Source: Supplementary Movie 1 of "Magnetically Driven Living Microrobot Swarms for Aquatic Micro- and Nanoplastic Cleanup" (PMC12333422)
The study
The authors culture the spiral-shaped bacterium Magnetospirillum magneticum strain AMB-1, which swims with flagella and carries internal chains of magnetite crystals (magnetosomes). They call the cells "MTB biobots", apply magnetic fields with custom-built electromagnetic coils, and test the cells for removing micro- and nanoplastics from water.

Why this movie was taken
It is part of the basic description of cell motion, covering cells without an external magnetic field and cells under a directional field set with a joystick. No plastic particles are mentioned for this movie. Imaging is by inverted optical microscope with a 50x objective and a monochrome camera; no fluorescent marker is described. The coloured outlines and dotted lines (yellow, red and magenta in the last frame) appear to be tracking overlays on individual cells, not stains. The file opens with a title card; the last frame is a single panel labelled "Real time", scale bar 10 µm. No clock is visible in the frames supplied, and the order and length of the segments between them are not known.

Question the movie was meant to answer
How do the bacteria move with and without a directional magnetic field, and how do their paths compare?

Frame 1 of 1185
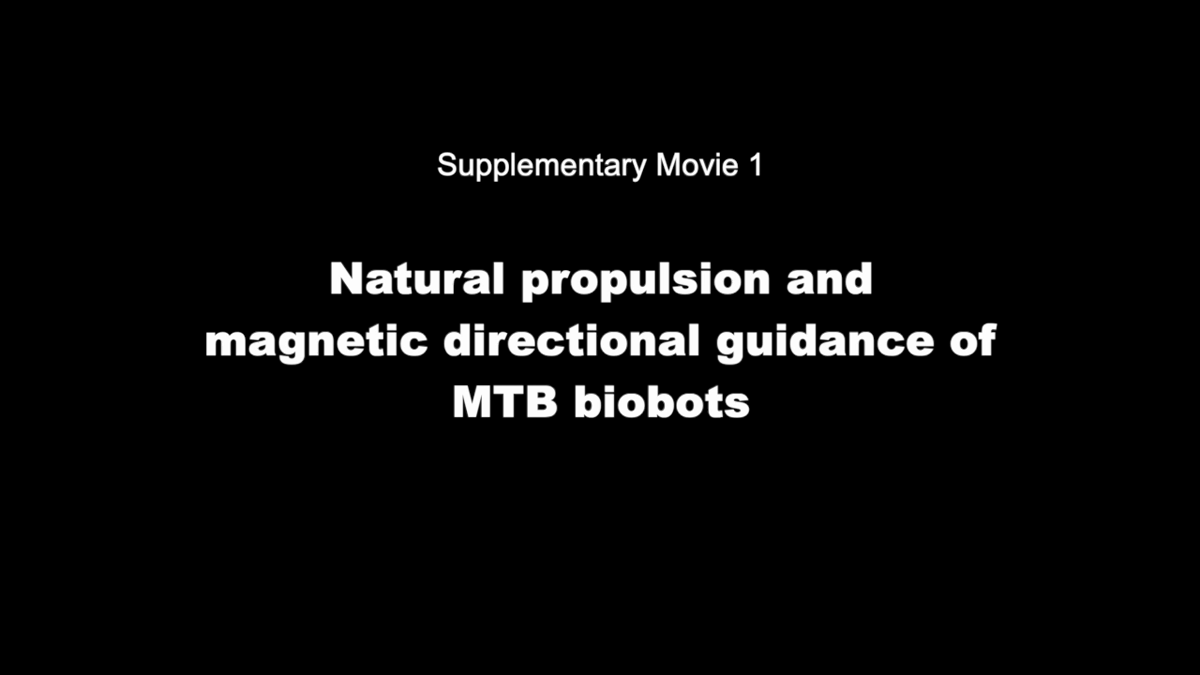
The living parts here are single cells of *Magnetospirillum magneticum* AMB-1, helical bacteria a few micrometres long, and two separate systems decide how each one travels. From other work, a rotary motor at each pole turns a flagellum, driving the corkscrew-shaped body forward or, when the motors switch, backward. Inside, membrane-bound magnetite crystals line up along the cell's long axis, held in a chain by the actin-like filament MamK and its partner proteins, so their moments add up to one compass needle. A field exerts a torque that turns the whole cell, but a uniform field does not pull it along; the flagella supply the thrust. In nature this alignment probably simplifies the search for low-oxygen water, with oxygen sensing setting when the cell reverses.

The movie should separate these two contributions. Without an applied field, Brownian rotation and motor reversals should scatter headings, although Earth's field may still bias them weakly. Under a steered field, paths should straighten along the field axis and bend when it turns, while speed should change little if the motors alone provide thrust.

No cells are visible yet: this opening frame is a title card naming "natural propulsion" and "magnetic directional guidance", so their motility and alignment cannot yet be judged.

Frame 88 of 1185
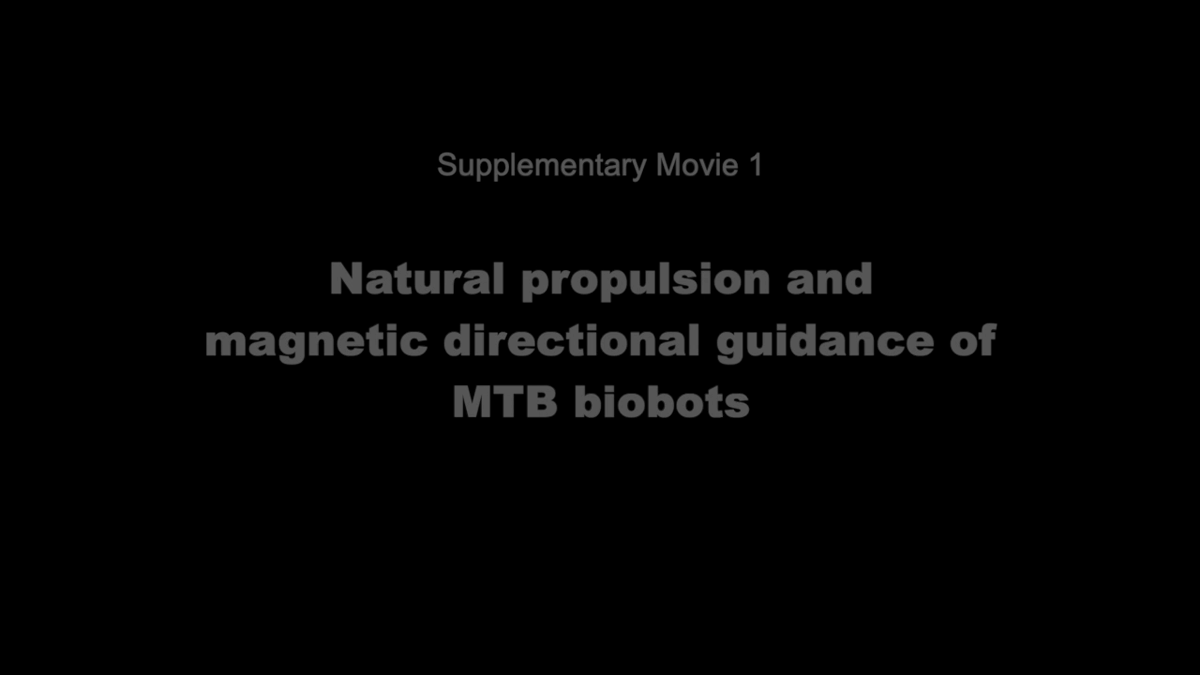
The bacteria have still not come into view, since only the title card is fading out. This interval therefore says nothing about the swimming or magnetic alignment of AMB-1, and the expectations in the first note remain untested.

When cells do appear, two kinds of direction change will need separating. A motor reversal should send a cell back along nearly the same line without its body turning around, because AMB-1 is known from other work to carry a flagellum at each pole. A magnetic torque should instead rotate the body itself, and cells responding to the same field should turn together. A drift shared by all cells, including any non-swimming ones, would point to fluid flow rather than to either mechanism.

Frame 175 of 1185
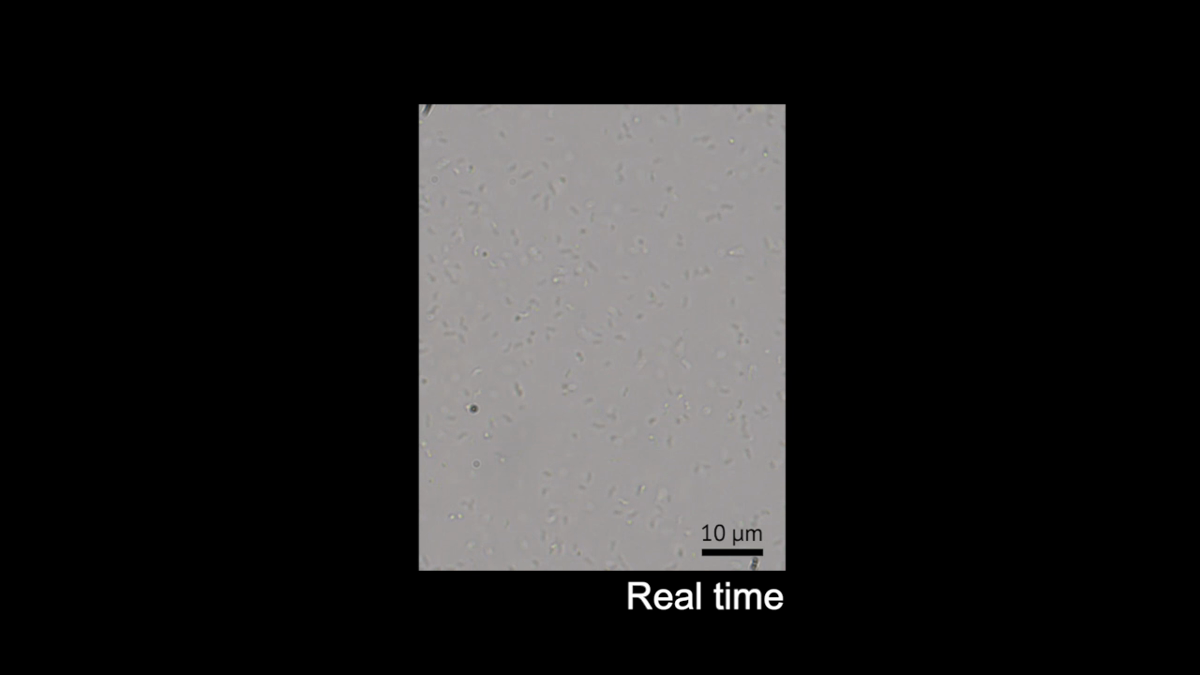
The AMB-1 cells are now in view under the "natural propulsion" heading, so presumably without an applied field, and they share no obvious body axis. Short rods about 2 µm long lie lengthwise, crosswise and diagonally, even between close neighbours. With only weak magnetic torque, Brownian rotation and each cell's own swimming history would leave headings scattered like this. From other work, Earth's field can partly align a cell with a strong magnetosome chain, so a slight bias cannot be excluded by eye. Chains that are short or incomplete in some cells would weaken it further, but magnetosomes are not resolved here.

Some cells are sharp and others are blurred or ringed, so the population occupies several depths and is free to swim out of focus. The helical turns are barely resolvable. One still shows orientation but not motion: swimming, reversals and the fraction of motile cells remain untested. The dense round particle among the cells, if unattached, could serve as a reference for flow.

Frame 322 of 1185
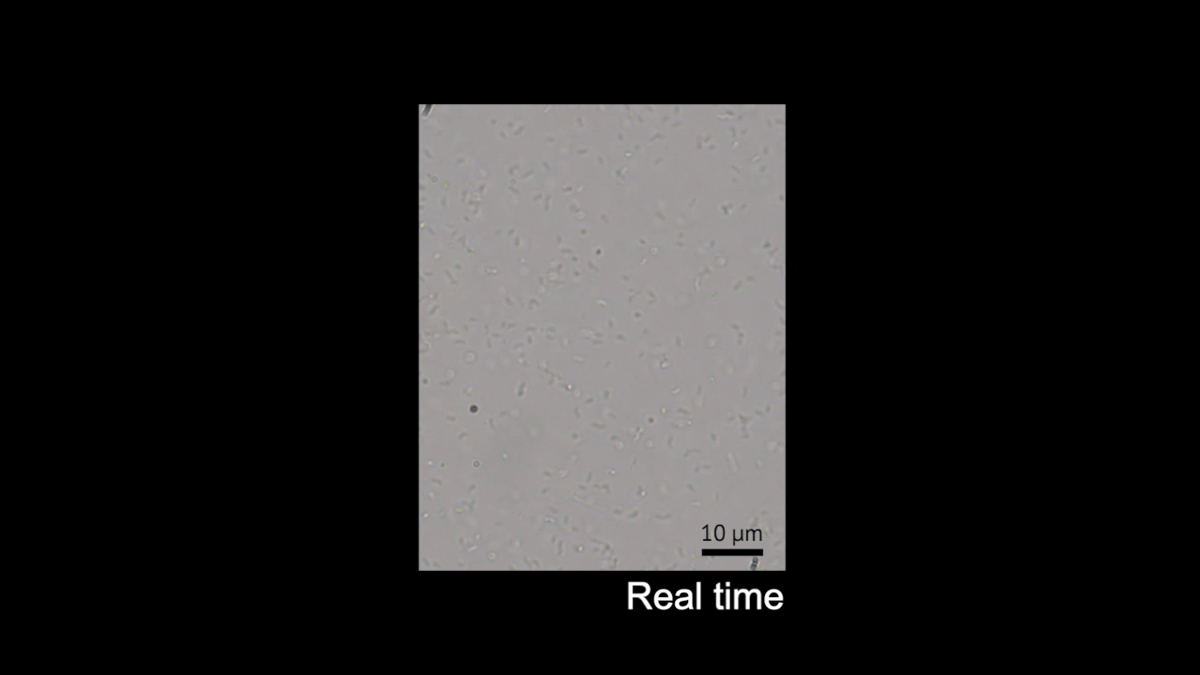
The population divides into free AMB-1 cells that swim without a shared heading and rods that stay put, as expected if flagella drive the swimmers while magnetic torque is too weak to align them. Short stretches of path can be followed for about 7-16 µm over half a second to two seconds. Their headings point all round the field, and their speeds run from about 5 to 33 µm/s, mostly 10-20 (assuming 30 frames per second). Diffusion should move a 2 µm rod only about a micrometre in a second, so this is swimming. Many paths bend gently, as Brownian rotation would make them, but none is long enough to show how far a cell wanders, because swimmers soon leave focus.

Many dark rods, including one beside the dense round particle, keep their position and angle throughout, so they are probably stuck to the glass and their mixed angles say little about free alignment. A few small dark round bodies arrive early and then stay put; they may be cells attached by a pole and seen end-on, or settled debris. The dense particle never moves, so it is probably attached too and cannot rule out flow.

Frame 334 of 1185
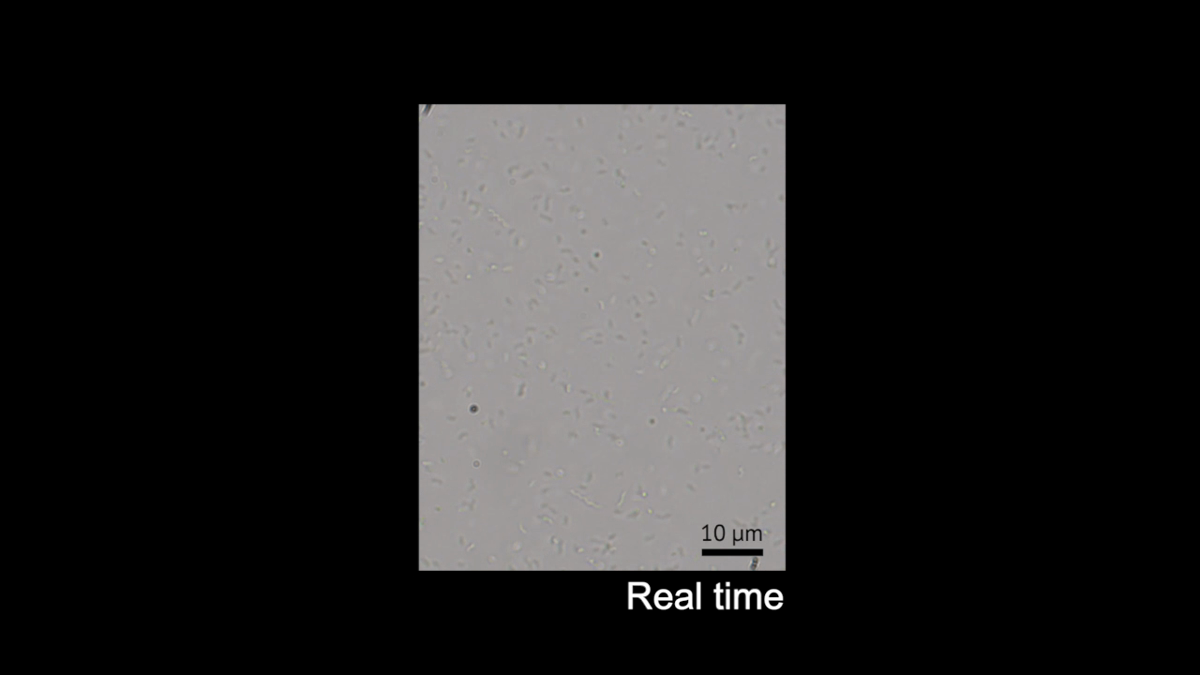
The same division between swimmers and stationary cells persists here. Many dark rods, not only the one by the dense particle, keep the same place and angle throughout. These are probably attached to the glass or non-motile, so their mixed angles say little about free alignment.

Turnover comes mainly from bright, wavy cells, probably at another depth, whose helical bodies now show. One can be tentatively followed for about 6 µm along its own long axis, roughly 15-20 µm/s if the movie runs near 30 frames per second, within the range of the earlier swimmers. That fits flagellar propulsion, since diffusion would move it well under 1 µm. Other bright cells keep differing headings, and no reversal can be identified. One long wavy cell stays in place, so shape alone does not mark swimmers.

Two dark round bodies shift by up to half a micrometre without progressing, suggesting Brownian motion or loose tethering. With so many stationary cells, a strong common flow near the glass is unlikely.

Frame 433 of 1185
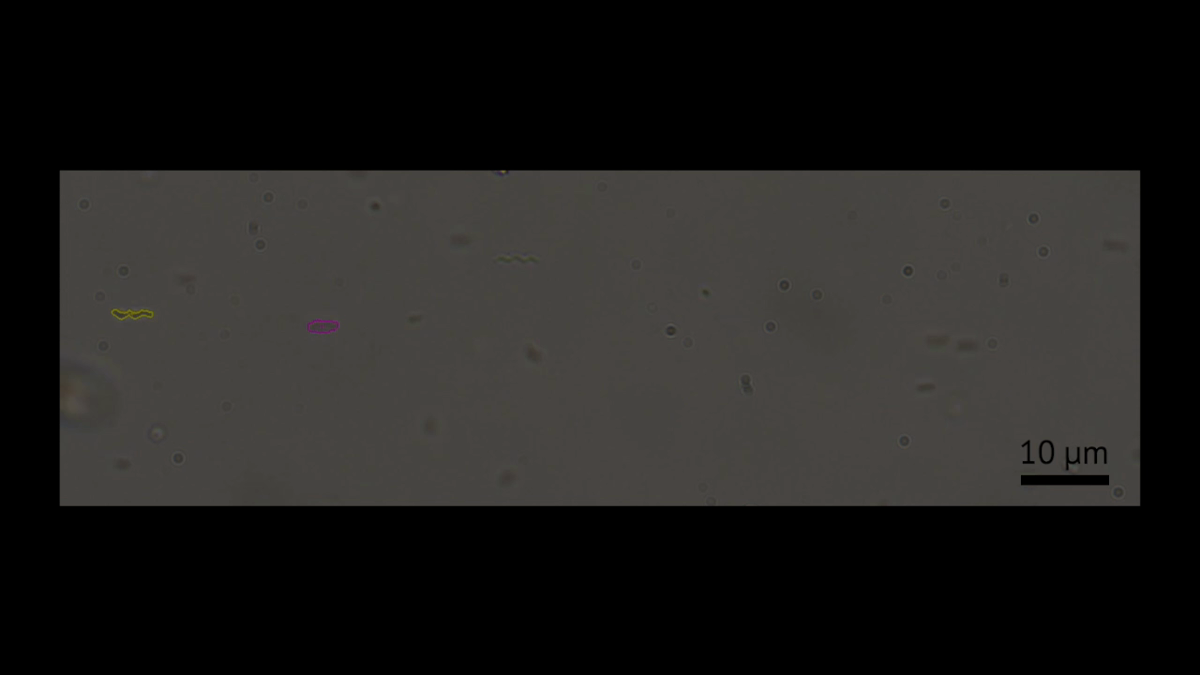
The AMB-1 cells are now a separate, sparser sample under magnetic navigation, titled "motion to the right", and three elongated cells already lie nearly parallel to that stated direction. Two are outlined for tracking; the third, also wavy, lies apart from them. This is what magnetic torque on the magnetosome chains should produce: if each chain runs along its cell's long axis, the body turns until the two match. Several blurred rods share the axis. Other short bodies lie steeply across it, but whether these are cells, attached debris or specks in the optics is unclear, so they cannot yet be counted as unaligned. The many round bodies about 1 µm wide are equally uncertain.

The wavy cells are nearly 5 µm long, with several helical turns resolved. The outlined cells were presumably chosen by the authors, so they may overstate how well the population aligns. A single view also gives no swimming direction or speed, and because this is a different field, no cell has been seen turning into line.

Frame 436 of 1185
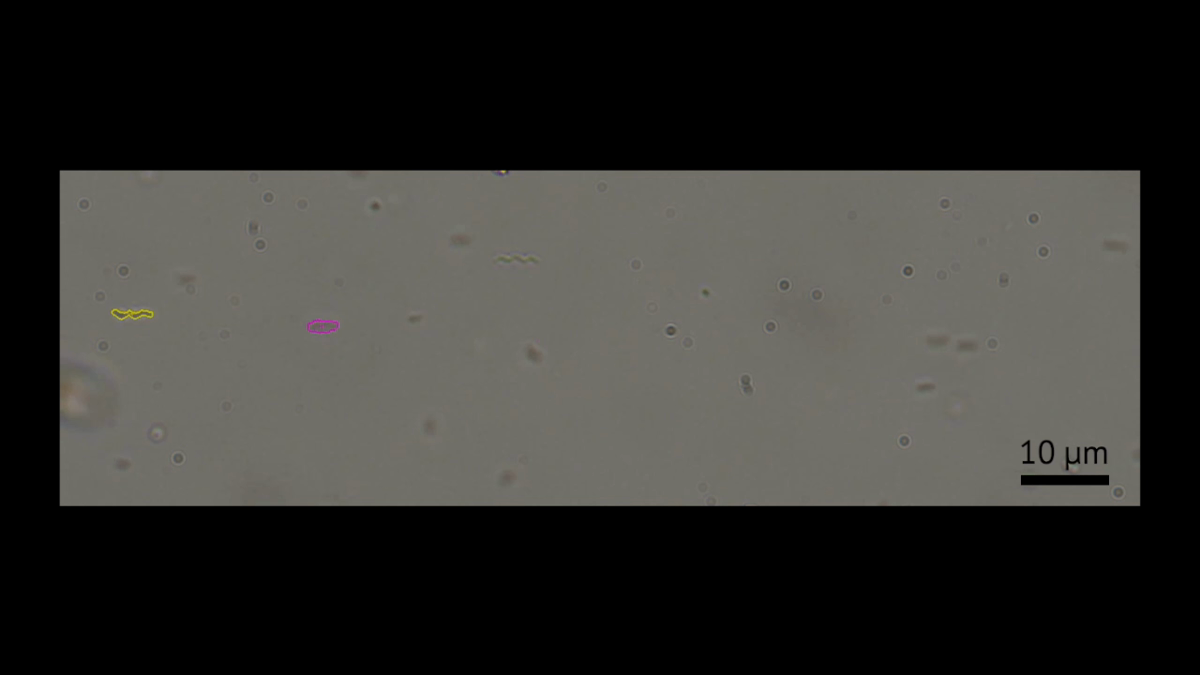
The tracked AMB-1 cells have not visibly moved or turned, so this interval does not yet show whether the magnetic field steers their swimming. At the 15-20 µm/s estimated for the unsteered swimmer, a cell would cover about 1.5-2 µm in this tenth of a second (assuming 30 frames per second). Yet both outlined cells, the third wavy cell and even the blurred bodies keep their places while the picture fades in. Because even passive bodies show no jitter, the clip is probably holding one still image, and the lack of movement should not be read as stalled flagellar motors.

The clearer view does refine the earlier description: two cells are wavy and nearly 5 µm long, but the other outlined cell is shorter, about 3.5 µm, with no resolved turns. It may be a younger cell, or out of focus. All three still lie close to the stated field direction.

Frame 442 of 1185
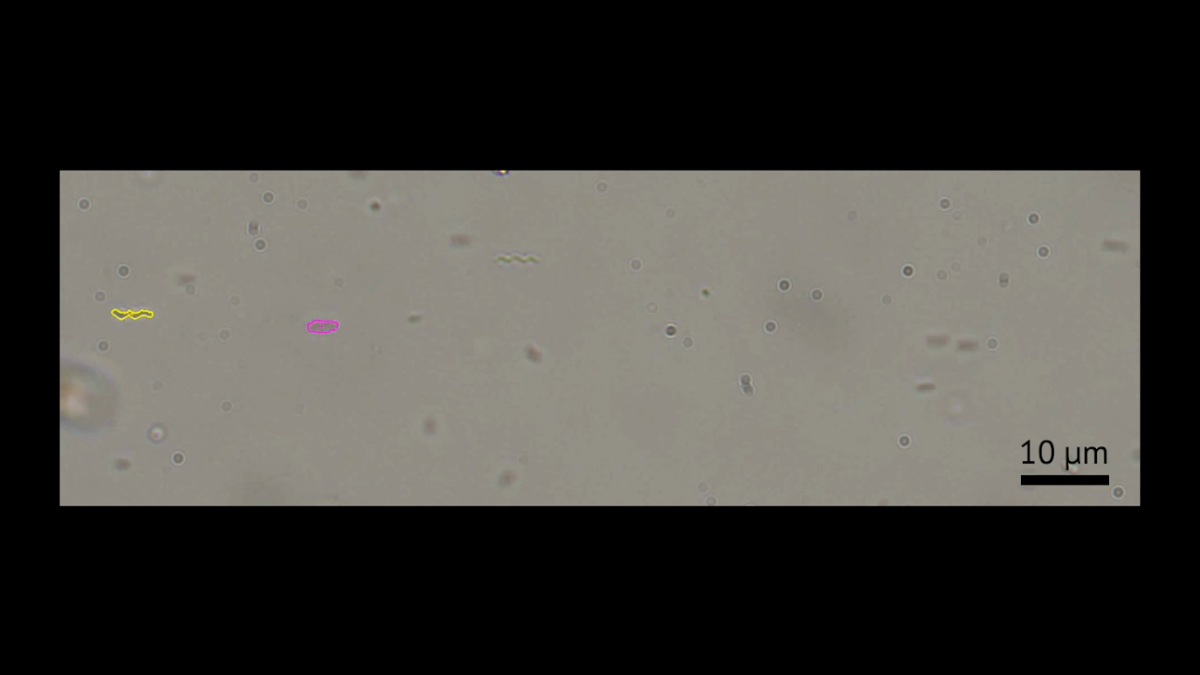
The AMB-1 cells show no swimming or turning in this interval: both outlined cells, the third wavy cell and the blurred and round bodies all keep their places and angles. An unsteered swimmer at the speed estimated earlier would cover about 3-4 µm in these six frames (assuming 30 frames per second). Since even passive bodies show no jitter while the picture finishes brightening, this still looks like a held image, so it tests neither flagellar thrust nor magnetic steering.

The clearer view makes some of the bodies lying across the field axis less likely to be cells. At least one, and probably three, look like two round bodies touching, so they may be debris, paired specks or dividing round cells rather than AMB-1 rods resisting magnetic torque. A few blurred bodies still lie obliquely, so incomplete alignment remains possible, but whether these are living, free AMB-1 cells cannot be told until the sample moves.

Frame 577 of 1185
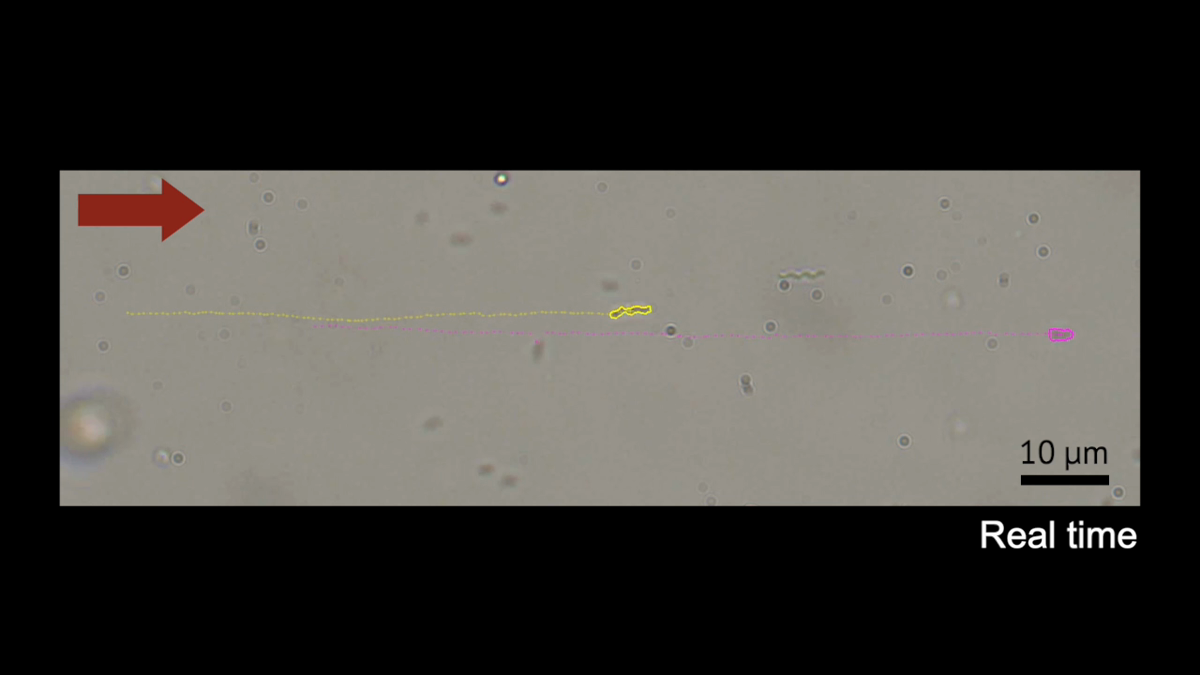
The AMB-1 cells now swim along the arrow, as expected if magnetic torque sets their heading and flagella supply the thrust. The two tracked cells cover about 57 and 84 µm, and the untracked wavy cell about 32 µm, each shifting sideways by under 2 µm. This is not only the authors' choice of cells: at least five other unoutlined, mostly blurred cells run the same way within a few degrees, three of them at about 13-17 µm/s. The unsteered swimmers, in contrast, headed in every direction. Alignment is not complete, because one bright cell cuts steeply across the arrow late in the run.

At 30 frames per second the wavy cells swim at about 10 and 19 µm/s and the shorter one at about 28, each fairly steadily. These speeds lie within the unsteered range, so nothing suggests that the field adds thrust. Such differences, with blurred bodies jiggling in place nearby, rule out a common flow.

None of these cells visibly reverses or heads against the arrow. AMB-1 has been reported swimming both ways along field lines (PMC11293504), so the shared direction may reflect a polar bias or too few cells. Movement began only well after frame 465, supporting the held-image reading, and no steering turn has been seen.

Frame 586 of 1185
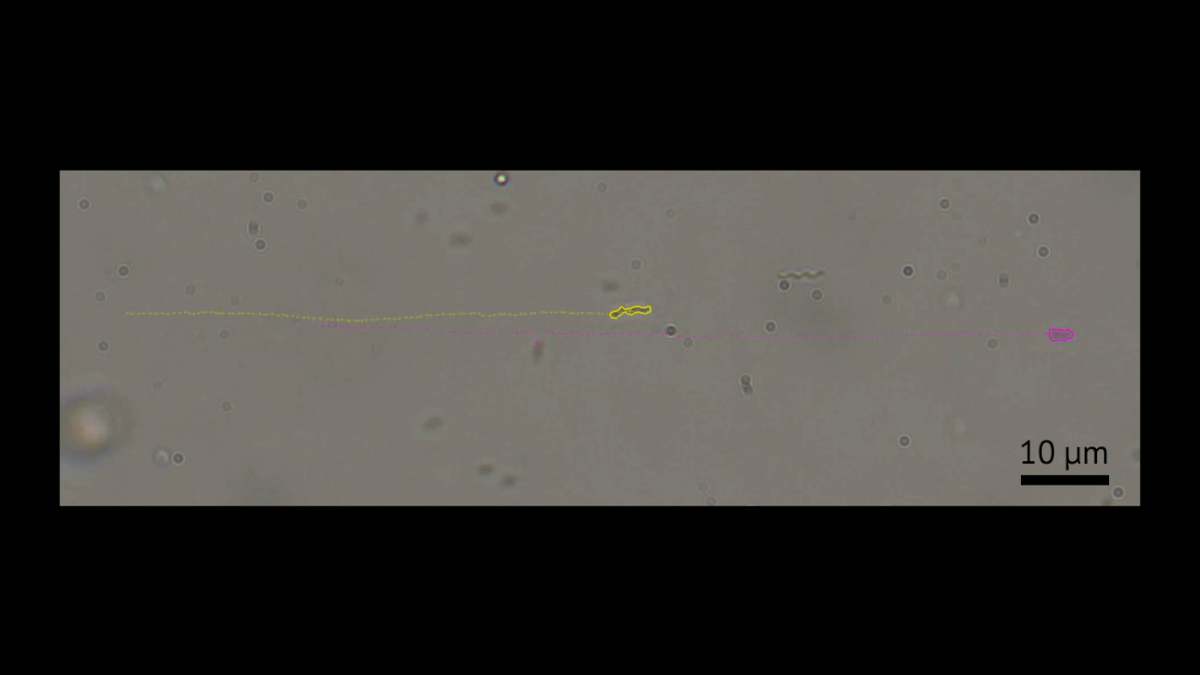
The AMB-1 cells neither swim nor turn in this interval. Both tracked cells, the third wavy cell and the blurred bodies keep their exact places as the picture darkens. The wavy swimmers would have covered about 3-6 µm and the shorter cell about 8 µm in these nine frames (assuming 30 frames per second), and passive bodies no longer jiggle, so the clip is probably held on its last image. The arrow's disappearance therefore cannot be read as the cells' response to a field being switched off.

The finished tracks do hint at how heading is maintained. The tracked wavy cell strays sideways by less than 1 µm, then returns toward its line, which suggests magnetic torque correcting small deviations caused by Brownian rotation or body wobble. Its body ends tilted roughly 10° from the arrow's direction, though its helical shape makes that angle uncertain. Response to a turned field remains untested.

